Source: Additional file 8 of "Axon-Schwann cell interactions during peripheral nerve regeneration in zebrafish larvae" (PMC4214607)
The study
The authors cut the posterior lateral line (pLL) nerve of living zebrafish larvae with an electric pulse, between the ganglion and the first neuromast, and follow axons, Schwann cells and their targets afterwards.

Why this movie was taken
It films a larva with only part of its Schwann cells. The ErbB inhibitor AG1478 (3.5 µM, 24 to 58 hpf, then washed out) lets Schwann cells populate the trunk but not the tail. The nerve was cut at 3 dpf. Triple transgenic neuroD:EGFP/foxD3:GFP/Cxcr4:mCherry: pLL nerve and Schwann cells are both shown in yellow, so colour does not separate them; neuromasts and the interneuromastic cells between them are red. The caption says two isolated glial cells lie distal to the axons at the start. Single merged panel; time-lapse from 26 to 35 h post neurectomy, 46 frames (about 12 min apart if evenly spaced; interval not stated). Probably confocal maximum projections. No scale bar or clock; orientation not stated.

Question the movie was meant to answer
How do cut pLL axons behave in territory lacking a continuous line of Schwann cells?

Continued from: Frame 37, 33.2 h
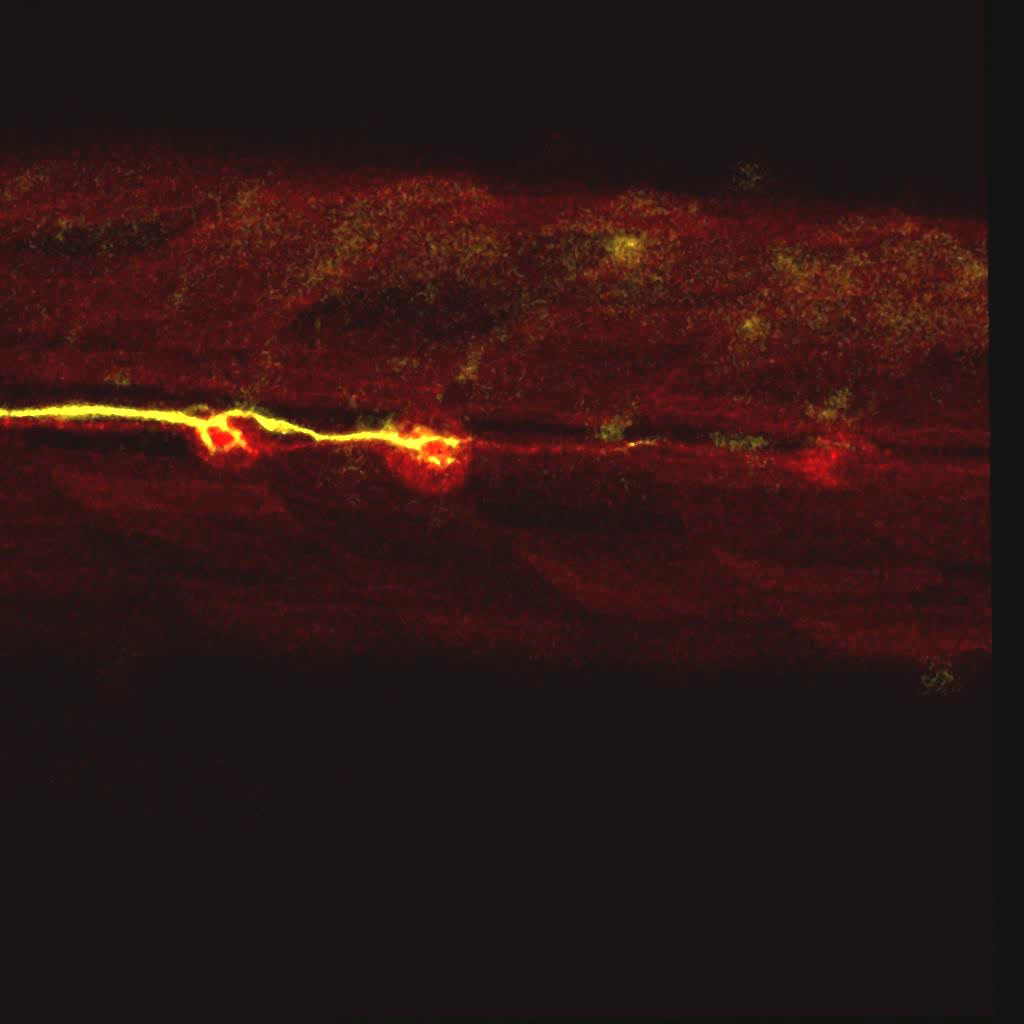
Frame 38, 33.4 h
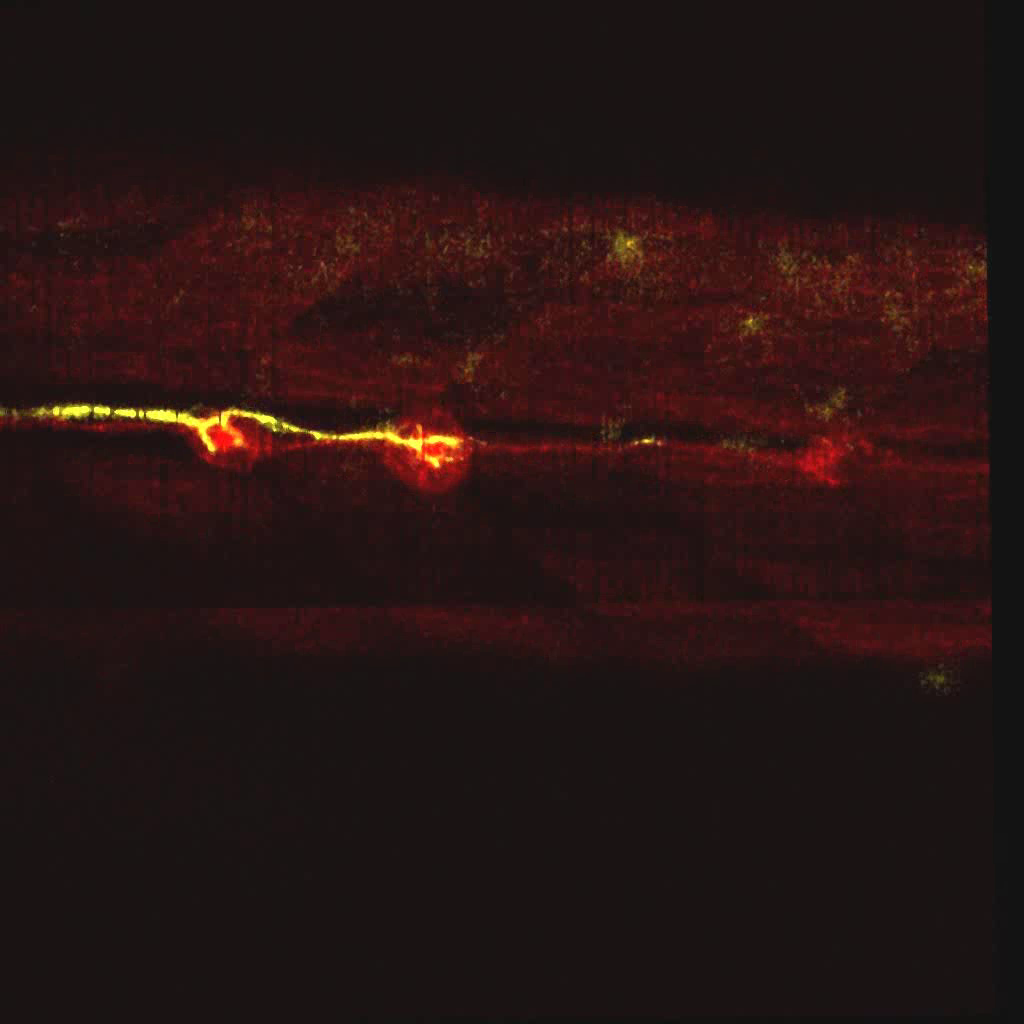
The regrowing nerve changes little in this interval. The GFP-labelled leading end stays just past halfway to the third neuromast, moving forward by no more than a small fraction of its own length. It still lies on the interneuromastic strand and short of the elongated signal ahead. One short interval is too little to tell whether the growth cone has begun another pause or is simply advancing slowly.

The main bundle now looks broken into segments, which could be mistaken for the beading of degenerating axons. The gaps line up with dark stripes crossing the whole tissue in a generally dimmer frame, so they are probably a scanning fault. The same fault makes the weaker far prong over the first neuromast and the new upright spur on the second unreliable as evidence of remodelling. Both targets otherwise keep their GFP-labelled contacts, so innervation appears to be maintained.

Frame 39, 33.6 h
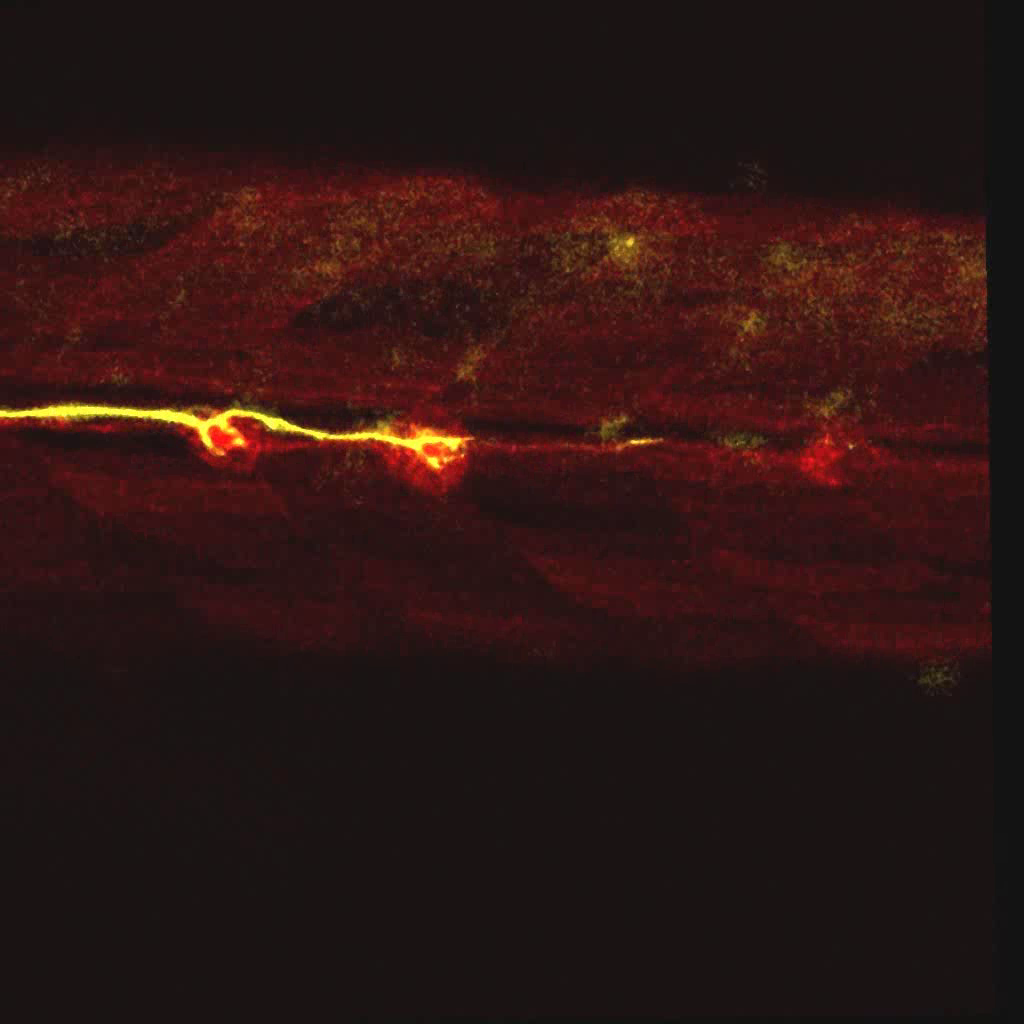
The regrowing nerve is intact and its leading growth cone has almost stalled on the interneuromastic strand. The main bundle is again one continuous GFP-labelled cable, and the upright spur on the second neuromast is gone. An axon that had really fragmented would not rejoin within about 12 minutes, so this supports reading the earlier breaks as a scanning fault.

The front gains only a sliver, still short of the elongated signal before the third neuromast. Since 33.2 h it has moved less than a tenth of a neuromast width, against about half a width in the same time before that, so it has slowed, although the striped frame between adds some uncertainty. Its labelled end looks longer mainly because more of the trailing part is visible. Faint label now lies along most of the stretch back to the second neuromast, above the level seen there before the axon arrived. That favours a thin axon still joined to the nerve, but short gaps remain and a detached glial process is not excluded. Both innervated neuromasts keep their GFP-labelled loops, so target contact persists while the lead axon explores.

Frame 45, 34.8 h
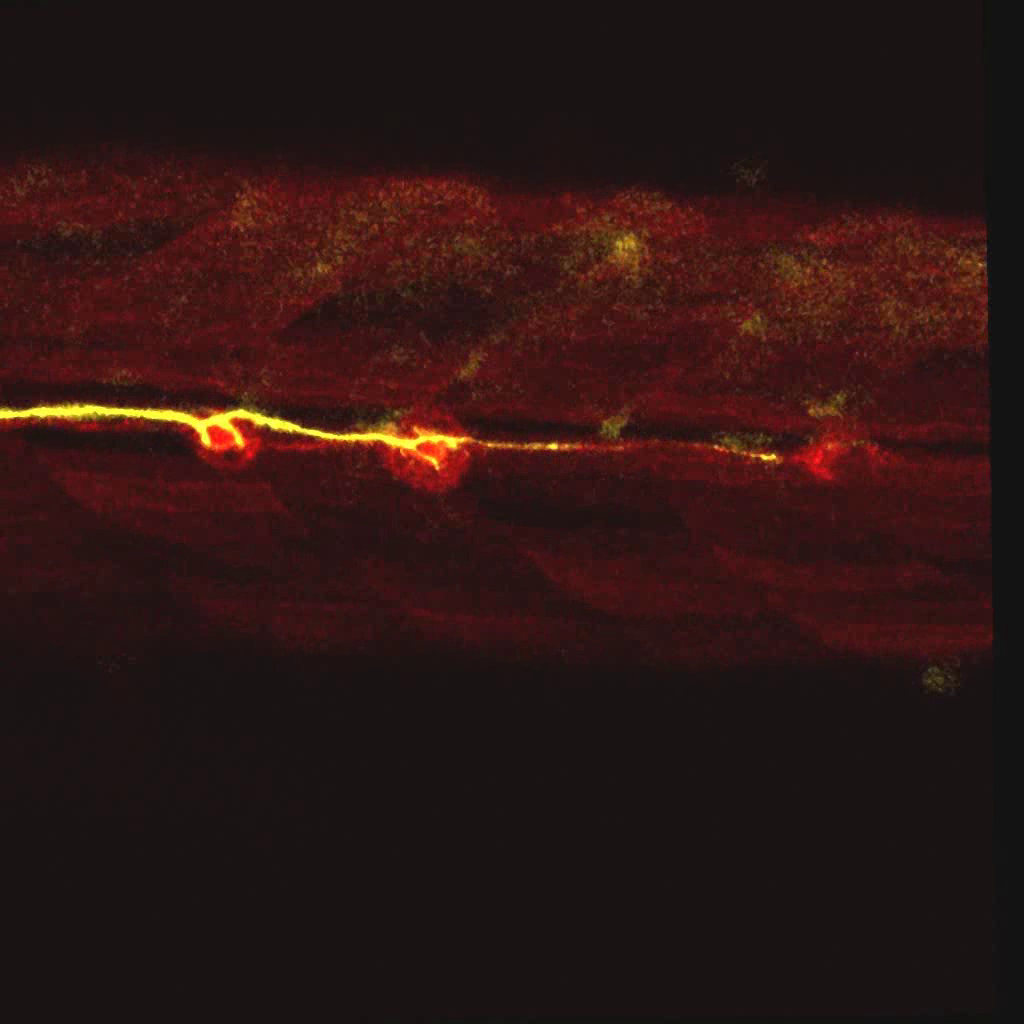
The lead axon has nearly reached the third neuromast while stronger label follows it along the same path. The GFP-labelled leading end gains about one and a half neuromast widths in fairly even steps, stopping just short of the neuromast's near edge, so its stall was only a brief lull. It skirts the underside of the elongated GFP-positive signal from about 34.2 h without stalling, and that signal neither moves nor brightens. If it is a glial cell, the axon passes it without an obvious response.

From 33.8 to 34.0 h, a stronger process leaves the second neuromast along the interneuromastic strand, its bright tip about a third of the way across by 34.8 h. It is probably a follower axon using the pioneer, the strand or both, though the pioneer's own shaft thickening behind its growth cone, or a migrating Schwann cell, could look the same. From 33.8 h a dim thread can be traced almost without a break between the second neuromast and the leading end, so the leader is very probably an axon extending from the nerve rather than a detached glial fragment. On the second neuromast a lower branch points outward beside a fainter loop; both innervated neuromasts keep their contacts.

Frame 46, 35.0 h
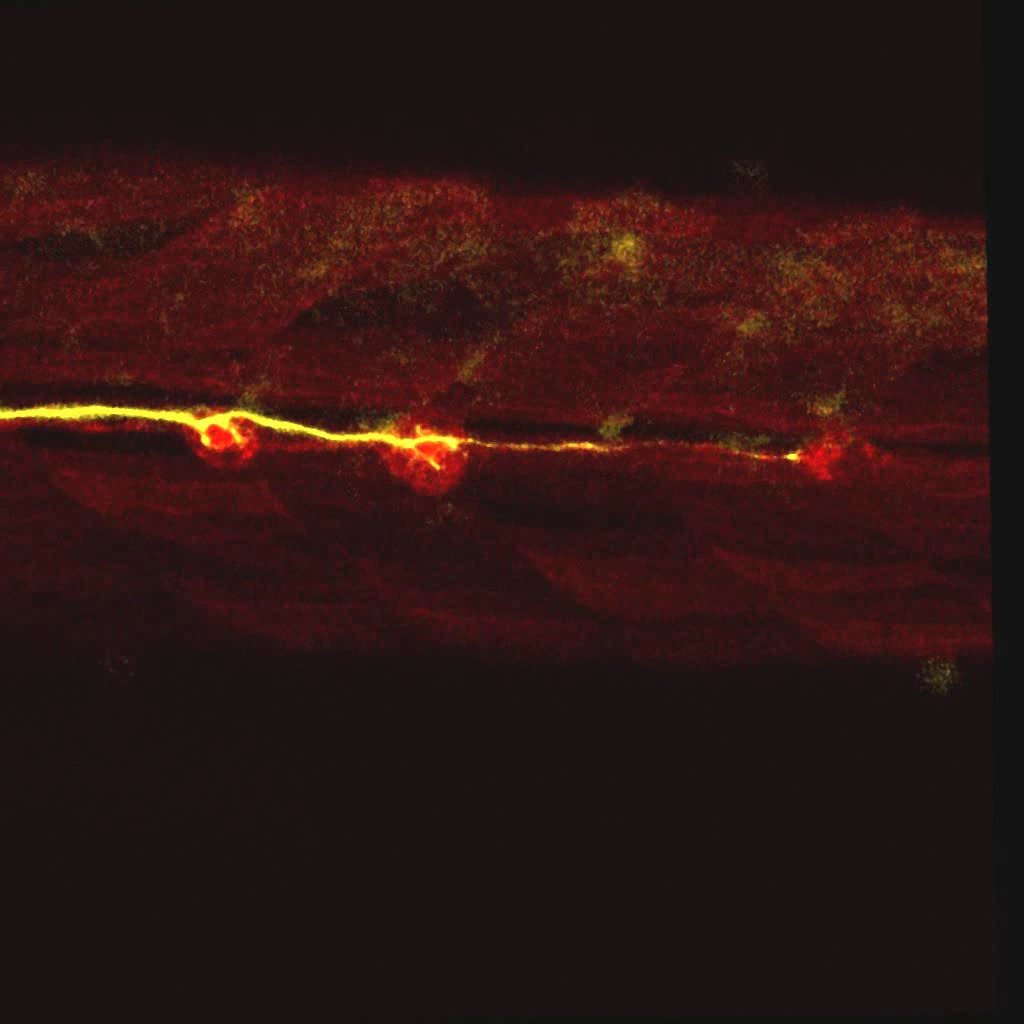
The lead axon has now reached its third target. Its GFP-labelled tip gains about a quarter of a neuromast width and meets the near edge of the Cxcr4:mCherry-positive cluster, where it looks slightly broadened. It has not yet branched there, so this is arrival rather than innervation; at the first two neuromasts, branching followed a pause at this edge.

Behind it, the stronger signal extends about half a neuromast width, to beneath the stationary faint patch. It fills ground that already held dim label, as expected if a second axon tracks the pioneer or the pioneer's shaft thickens, although a glial cell could do the same. The thread ahead of it remains dim but almost unbroken to the leading end, and the elongated signal has not moved. Arbors persist on both earlier targets, though their loops are now closed only by faint label.

Over the nine hours, regrowing axons thus crossed gaps without a visible continuous Schwann cell line, staying close to the interneuromastic strand. The strand or neuromast cues may help guide them, but in other work axons of larvae lacking Schwann cells grew erratically off the nerve's path [PMC7957880], so such cues may not be enough alone. The shared label cannot exclude accompanying glia.

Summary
Lateral line afferents carry hair-cell signals from neuromasts to a ganglion. After injury, surviving neurons must regrow axons to those targets, normally along Schwann cells. Here ErbB inhibition left the tail without a continuous glial line, while neuromasts and the interneuromastic strand remained. At 26.0 h the regrowing nerve ended short of the first neuromast. It arrived at about 26.8 h, branched by 27.2 h and looped around the centre by 27.8 h. A branch then joined a presumed isolated glial cell, whose position stayed marked by a swelling in the nerve, and a process emerged beyond it from 28.2 h, reaching the second neuromast at 29.4 to 29.6 h. Branches covered that target by 30.8 h. Outgrowth resumed at 31.0 h, paused, then continued from 32.2 h in an uneven run as a very thin process along the strand, probably a pioneer axon, meeting the third neuromast at 35.0 h. Stronger label, probably a follower, advanced behind it from about 34.0 h. Arbors on the first two neuromasts changed shape but persisted.

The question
The movie answers this partly. Cut axons were not stopped by the lack of a continuous Schwann cell line: the GFP-labelled front kept to the nerve's path and contacted three neuromasts in turn (26.8, 29.6 and 35.0 h). At 28.4 h the outgrowth lies beyond a presumed glial cell, consistent with a stepping stone. From 32.2 to 35.0 h the front follows the interneuromastic strand through territory with little glia, passing the elongated signal without an obvious response. Other work proposes guidance along trails of interneuromastic cells, but also finds erratic growth in larvae without Schwann cells [PMC7957880]. In this study's own movies of larvae treated from 10 hpf, one leading axon strays from the line and another retracts. The strand alone may therefore not be enough, and trunk or scattered glia may have helped here. The shared label cannot exclude travelling glia, and the second isolated cell was never securely identified. With one larva and the strand intact, efficiency and guidance cues remain untested.

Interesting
First, axons slowed or lingered at the first two neuromasts, then branched within about half an hour, and outgrowth later resumed. In fish with Schwann cells, pioneers have been seen to pass a denervated neuromast, with a follower entering about six hours later [PMC12848573]. Local cues might switch growth cones from elongation to arborisation sooner when glia are sparse. I am fairly sure of the sequence, unsure of the cause. Ablating one neuromast or its hair cells, with single-axon labelling and a fully glia-lined comparison, would test this and show whether the same axon does both.

Second, a faint, thin leader preceded stronger label in the last gap. From 33.8 h a dim thread joins the leader to the second neuromast, so it is very probably an axon, and pioneers may prepare the route for followers. Confidence in a true follower is moderate, because the pioneer's own shaft could have thickened and glia share the label. Separately coloured axons and Schwann cells, then laser removal of the leader, would test it.

Third, loops over the first two neuromasts opened and closed within an hour: the first was open at 32.4 to 32.6 h and joined by 33.2 h, the second open at 32.0 h and joined by 32.2 h. Loops and free-ended branches are normal features of these arbors [PMC11318972], so axons may be sampling hair cells before stabilising. Confidence is moderate, since focus contributes. Faster volumetric imaging with hair-cell and synaptic markers, with and without hair-cell activity, would test this.

